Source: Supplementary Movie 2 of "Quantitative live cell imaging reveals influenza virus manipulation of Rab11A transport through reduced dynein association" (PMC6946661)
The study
The authors use fast dual-view light-sheet microscopy (diSPIM, about 330 nm resolution in all directions) to film and track Rab11A, a small GTPase that marks recycling endosomes, and influenza virus ribonucleoproteins in living human lung epithelial (A549) cells, with or without cytoskeletal drugs or respiratory virus infection.

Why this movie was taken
It is a sample close-up of the foci that the tracking method follows. A549 cells stably express GFP-Rab11A, shown in grey to white. Red spheres are spot centres found by the software. Thin lines are tracks; in the companion workflow movie they are coloured by time, blue early and red late, and the same code probably applies here. A white circle and later a white arrow are the authors' marks for foci to watch. No drug or infection is stated for this movie. Single panel; single-colour volumes were taken about 0.7 s apart. The printed clock runs from 0 to about 418 s. Scale bar 0.5 µm.

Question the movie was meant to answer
How do individual GFP-Rab11A foci behave over several minutes, alone and near other foci?

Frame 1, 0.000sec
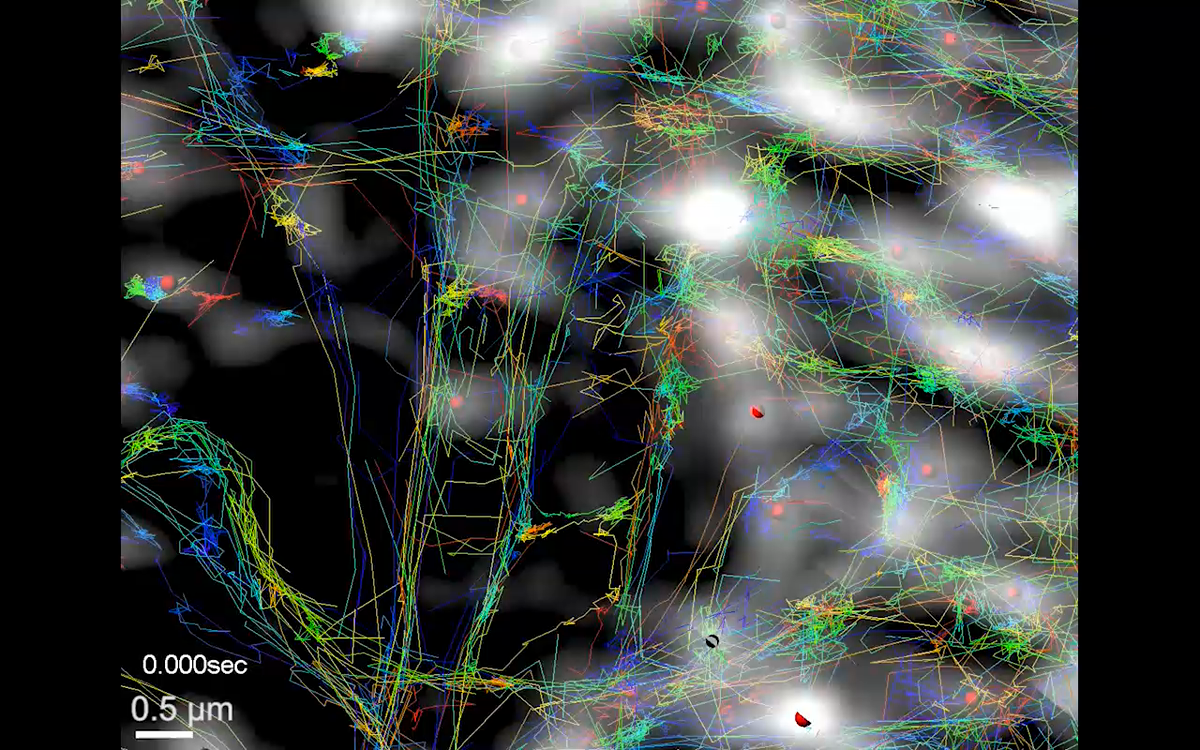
Rab11A is a small GTPase that, when bound to GTP, sits on recycling endosomes and recruits effectors. Known from other work, these link the membranes to dynein and kinesin for microtubule runs and to myosin V for actin-based movement, so that internalised receptors and membrane return to the cell surface. Influenza ribonucleoproteins use the same carriers, but no infection is stated here. The movie asks how individual foci in A549 cells alternate between travelling and lingering, and what they do when they meet.

At time zero, GFP-Rab11A is unevenly distributed: a few intense foci, some more than 0.5 µm across, lie among many dimmer ones. With about 330 nm resolution, a large focus could be one endosome or several clustered vesicles, and GFP overexpression may enlarge the pool.

The tracks already drawn apparently summarise the whole recording, since they cross areas with little Rab11A now. Many run in long, nearly parallel bundles, several converging at one edge of the field, as expected if successive carriers reuse the same microtubules, though no cytoskeleton is labelled. Elsewhere, tight tangles mark foci that jiggled locally, probably tethered, caught in actin or between motor engagements. A single frame cannot yet show direction, speed, fusion or fission.

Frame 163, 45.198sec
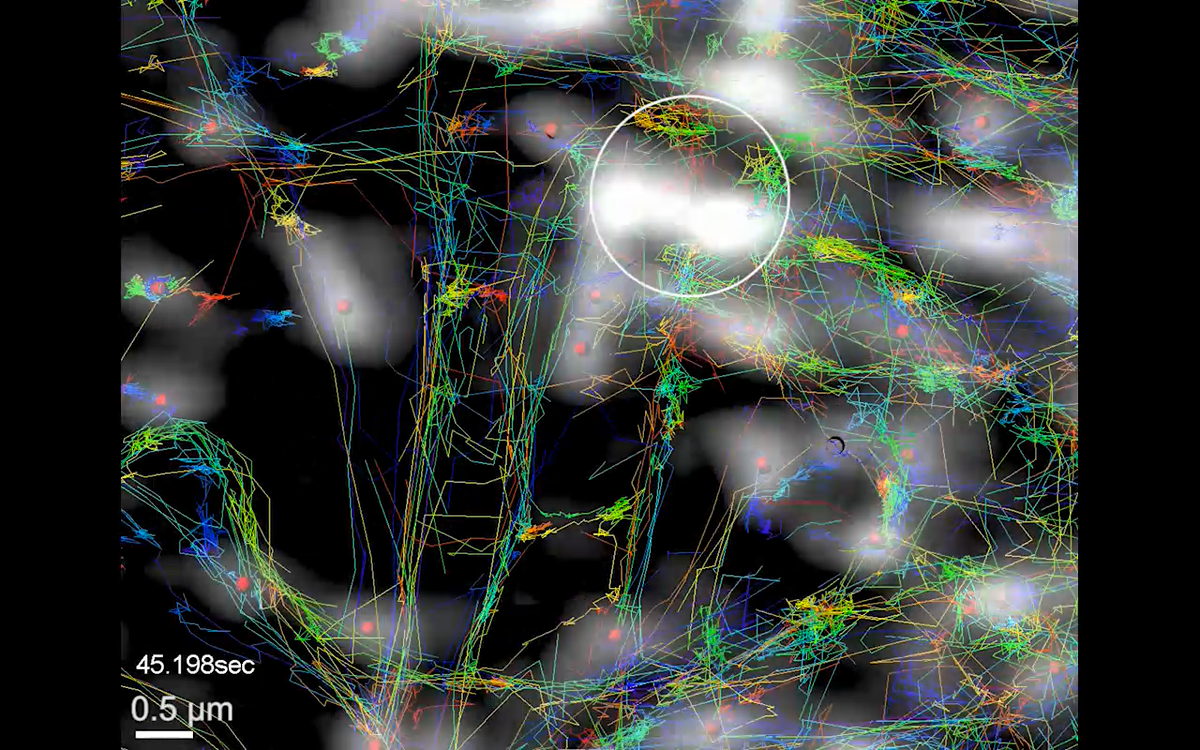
The circled Rab11A focus is in a lingering phase that ends with a second focus growing at its side. For about 40 s its position shifts only a few tenths of a micrometre, so it is probably tethered, caught in actin, or held by opposing motors. It is not inert: between about 17 and 29 s it spreads into a longer, dimmer band, then compacts and brightens again.

From 42 s a lobe extends from its side, curls toward the intense focus above by 43.5 s, and by 44.4 s has condensed into a second, equally intense focus about 0.8 µm away, joined by a dimmer bridge. Growth through a lobe favours a tubule or bud pulled from the resident over an unrelated carrier passing by. The resident loses no obvious brightness, but saturation could hide a loss. The focus above dims and shifts as the lobe grows, so it may be the source, and entry from another depth remains possible.

Elsewhere, turnover is much faster: many foci move or vanish within seconds, often along track paths, probably shared microtubules. Resident and mobile endosomes thus coexist within micrometres.

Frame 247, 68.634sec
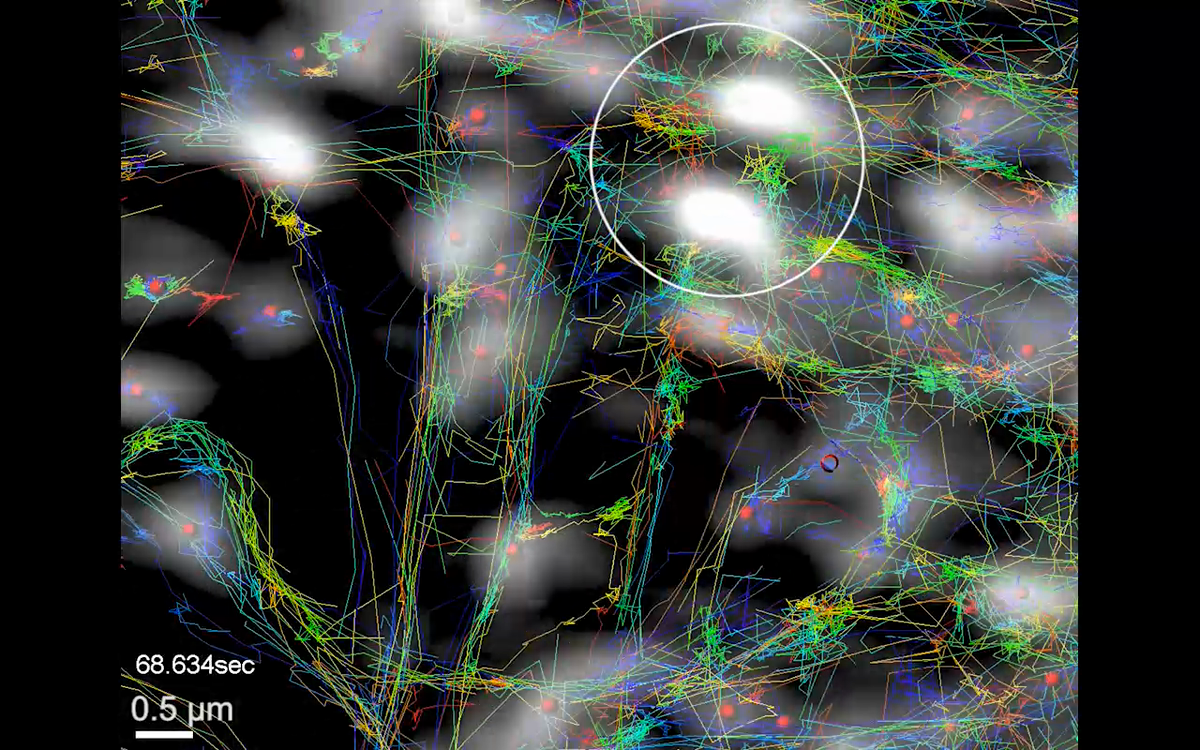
The pair that seemed joined separates by 46 s, and the newer member leaves in a stop-and-go run. It slides off the resident onto a neighbouring track bundle, covering about 1.4 µm between 45 and 47 s (0.8 µm/s), pauses for about 2 s as a round focus, creeps about 1 µm farther by 54 s, then stretches and speeds up again, reaching the convergence point by 57–58 s. It can be followed without a gap, so one carrier is likely. Bursts and pauses within one trip suit microtubule motors that detach or stall and re-engage. Its partner stays put without obvious dimming. That argues against complete, lasting fusion, but saturated signal could hide exchange of membrane or cargo during a brief fusion.

The resident now sits about 1 µm from another intense focus, and both persist with little movement, suggesting a local holding site. The enlarged circle includes both.

Across the field, Rab11A goes from an elongated, diffuse patch to a compact, bright focus where tracks cross. A tubular carrier may have rounded up, or several vesicles gathered as they paused.

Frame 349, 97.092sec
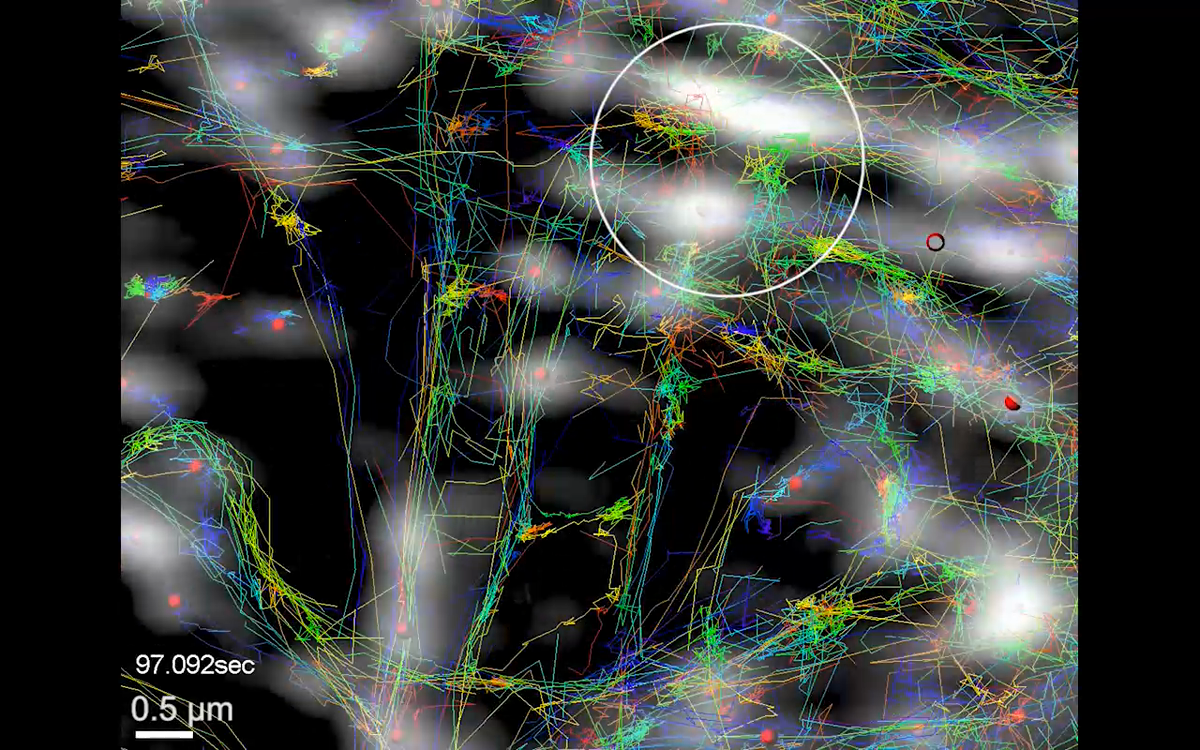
The long-lingering pair now reorganises, with its two members behaving differently, while fast traffic runs past it. The upper focus spreads from a compact spot into a band nearly 2 µm long, probably a tubule being pulled out by motors or several vesicles lining up along one filament. Its neighbour stays intense until about 88 s, with a dimmer lobe beside it from 83 s, then loses part of its Rab11A signal by 97 s. Membrane may have left by budding or vesicle dispersal, or the endosome may have moved in depth. Bleaching is unlikely, since another focus near the edge of the field brightens meanwhile. Transfer between the pair is possible, but no clear bridge shows it.

The compact focus at the track crossing stretches along the tracks by 78 s and largely disperses by 88 s. Meanwhile three elongated carriers in turn run down nearby bundles to the convergence point, at 72–75, 79–84 and 94–98 s. The later two average about 0.8 µm/s; the first covers about 3 µm in under 2 s, near 1.7 µm/s if one carrier. In other work, purified dynein complexes move at about 1.5 µm/s between frames (PMC10662051), so microtubule motors can explain these runs.

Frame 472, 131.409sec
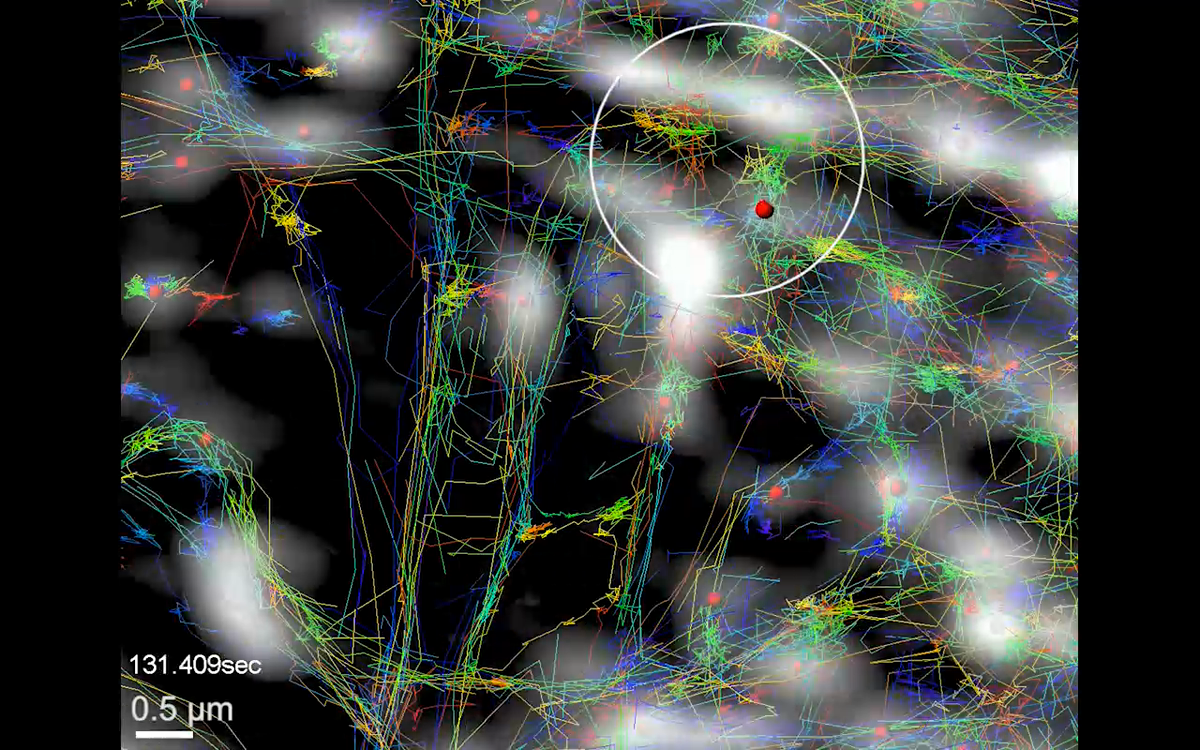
The lower circled Rab11A focus recovers, so its dimming was temporary and is weak evidence for lasting membrane loss. It brightens again by 103 s. By 115 s it is an enlarged focus with a tail reaching toward the vertical track bundle below. At 126 s it is dimmer and forked, with a lobe toward its upper neighbour, then compact again at 131 s, about 0.5 µm from where it was at 97 s and still tailed. Motors may be pulling a tubule from a tethered endosome, or vesicles may be gathering and dispersing around it. Movement in depth could add to the flicker. The upper band stays elongated but loses intensity, so transfer between the two is possible, though not shown.

On the curved bundle, Rab11A shuttles. A focus near the convergence point appears progressively farther up the curve between 111 and 116 s, about 0.5 µm/s if one carrier. From 116 to 123 s signal spreads or alternates between that end and a site about 1 µm back, gathers there into one bright focus by 124 s, and by 129 s steps toward the convergence point. Travel in both directions on one path suits a cargo carrying opposing motors, or traffic meeting on shared microtubules.

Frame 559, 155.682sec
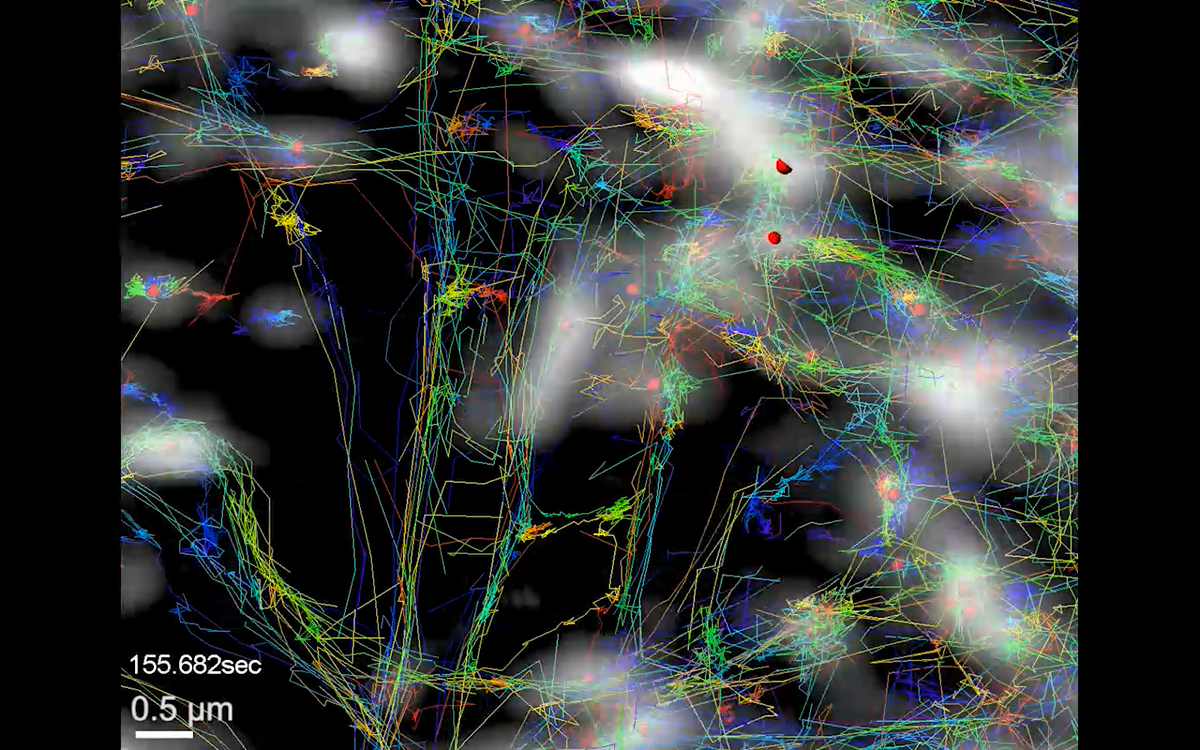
The lingering Rab11A focus finally breaks up, and its membrane probably leaves along several routes. It dims sharply by 136 s, while signal extends down the vertical track bundle that its tail had pointed toward. That signal detaches and reaches the lower junction by 147 s, at roughly 0.3 µm/s if one carrier, so the tail was probably an early stage of motor-driven departure. The remainder splits into two lobes. One becomes a streak on the neighbouring bundle by 151–156 s; the other stays beneath the upper band, which then bends down to meet it and brightens. This could be docking, fusion or overlap in depth; membrane transfer remains unproven.

On the curved bundle, Rab11A stays stretched toward the convergence point until about 150 s, then reverses. It appears progressively back up the curve in consecutive volumes, about 1.7 µm in 3.3 s (0.5 µm/s), as a single focus throughout, so one carrier is likely. A stretched pause before turning back suits a tug-of-war: vesicles carrying both dynein and kinesin often elongate before they reverse in a purified system (PMC10662051). No motor is labelled here.

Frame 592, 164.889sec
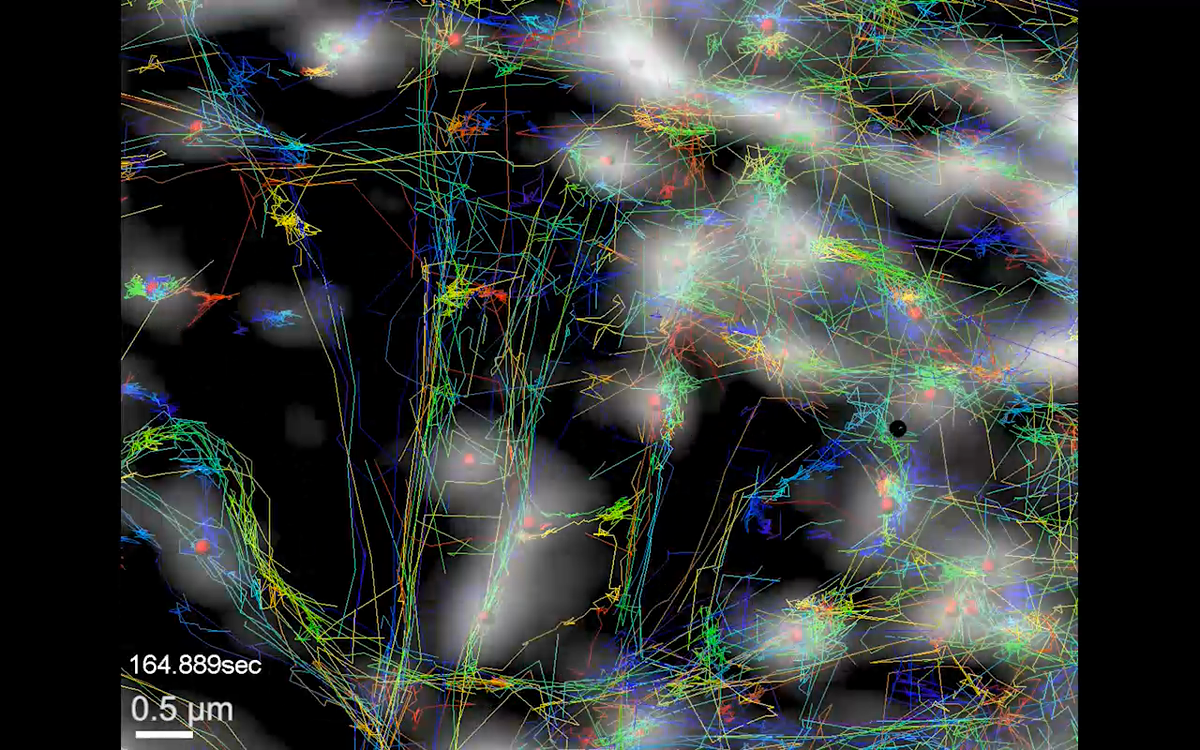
The Rab11A streak I described on the neighbouring bundle makes a fast run, then stalls. Between 155.7 and 159 s it moves about 2 µm toward the convergence point, near 0.6 µm/s if one carrier, which suits processive microtubule motors. From about 160 s it hardly advances and broadens beside a lateral tangle of tracks, possibly an actin-rich or crossing-filament obstacle. The software marks two spots inside it, so it may be a tubule or two vesicles travelling together.

A second, dimmer focus enters the same bundle by 159 s, advances about 1 µm, and pauses from about 161 to 163 s behind the stalled signal. By 165 s it has shifted sideways onto the neighbouring vertical bundle, about 0.7 µm from the stalled signal's near end. That looks more like a detour around a blocked route than joining a queue, although overlap in depth could mislead. Successive use of one bundle still supports a shared track.

The bent upper band separates from the lobe beneath by about 161 s. The lobe stays bright until 163 s, then becomes diffuse, so their contact was transient; brief exchange remains possible.

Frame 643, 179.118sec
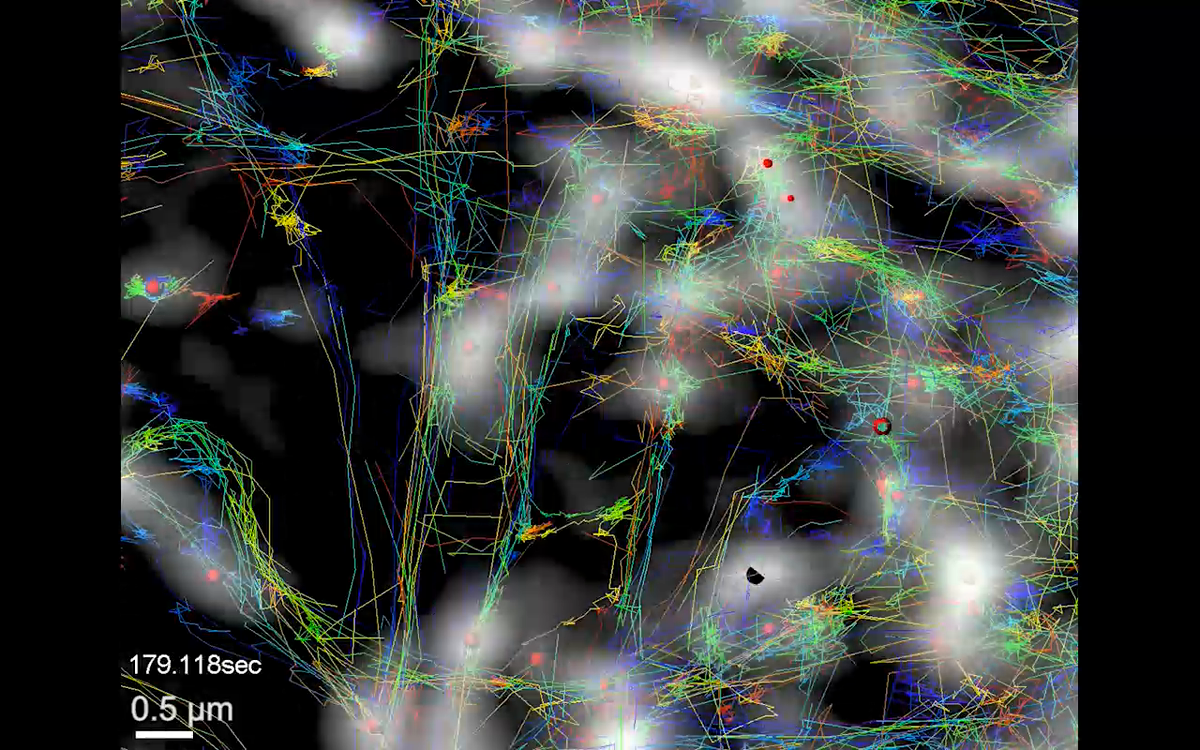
The stalled Rab11A signal stays beside the tangle of tracks until about 178 s, then its upper end clears by 179 s and signal lies lower, toward the convergence point. A pause of roughly 18 s ending this abruptly suits an obstacle passed or motors re-engaging, although partial dispersal is possible.

During the stall, the follower that had sidestepped backs up the neighbouring bundle by 167 s, about 0.6 µm away from the convergence point. A new focus meanwhile comes down the stalled signal's own bundle, and by 168 s only one is seen between their two positions, so they may have met. This focus descends at about 0.45 µm/s and by 171–172 s is no longer separate from the stalled signal; queueing, fusion and a move in depth look alike here.

Upstream, Rab11A appears on the vertical bundle by 173 s and forms a slanting band over 1.5 µm long by 177–179 s. Several spots fall within it, so it is more likely a convoy or a beaded tubule than one round endosome.

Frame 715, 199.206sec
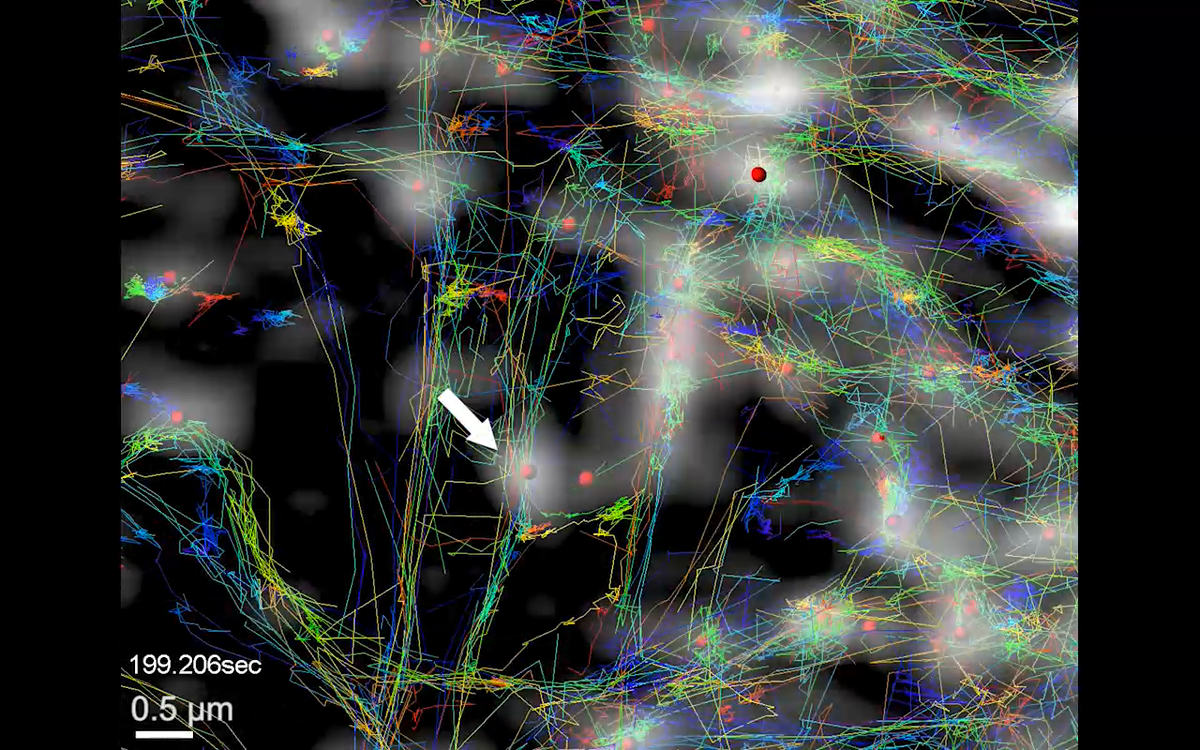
The arrowed Rab11A focus makes a fast run and then halts, while its neighbours change shape. By 194 s it lies near the convergence point and runs up its bundle, about 1.5 µm in 3.3 s (0.5 µm/s), opposite to most runs so far, so motors of both polarities probably use these tracks. It stops abruptly at about 197 s and slips back slightly. By 199 s it has a lobe with its own spot, and faint signal reaches toward a band on the next bundle; membrane may be crossing between bundles, but blur overlap could look the same.

Earlier, the slanting band breaks up by 181 s and a fragment moves toward the convergence point, as expected of a loose convoy or a tubule in fission. On the next bundle, a transverse streak over 1 µm long at 181–182 s is gone by 184 s, and a focus above becomes compact and intense by 187 s. A second focus appears about 0.9 µm below it by 190 s, while the first is still bright; the first fades by 193 s as the second brightens. Membrane may have shifted from one to the other, or two carriers behaved independently. The second then spreads along the bundle into a dimmer band about 1.5 µm long.

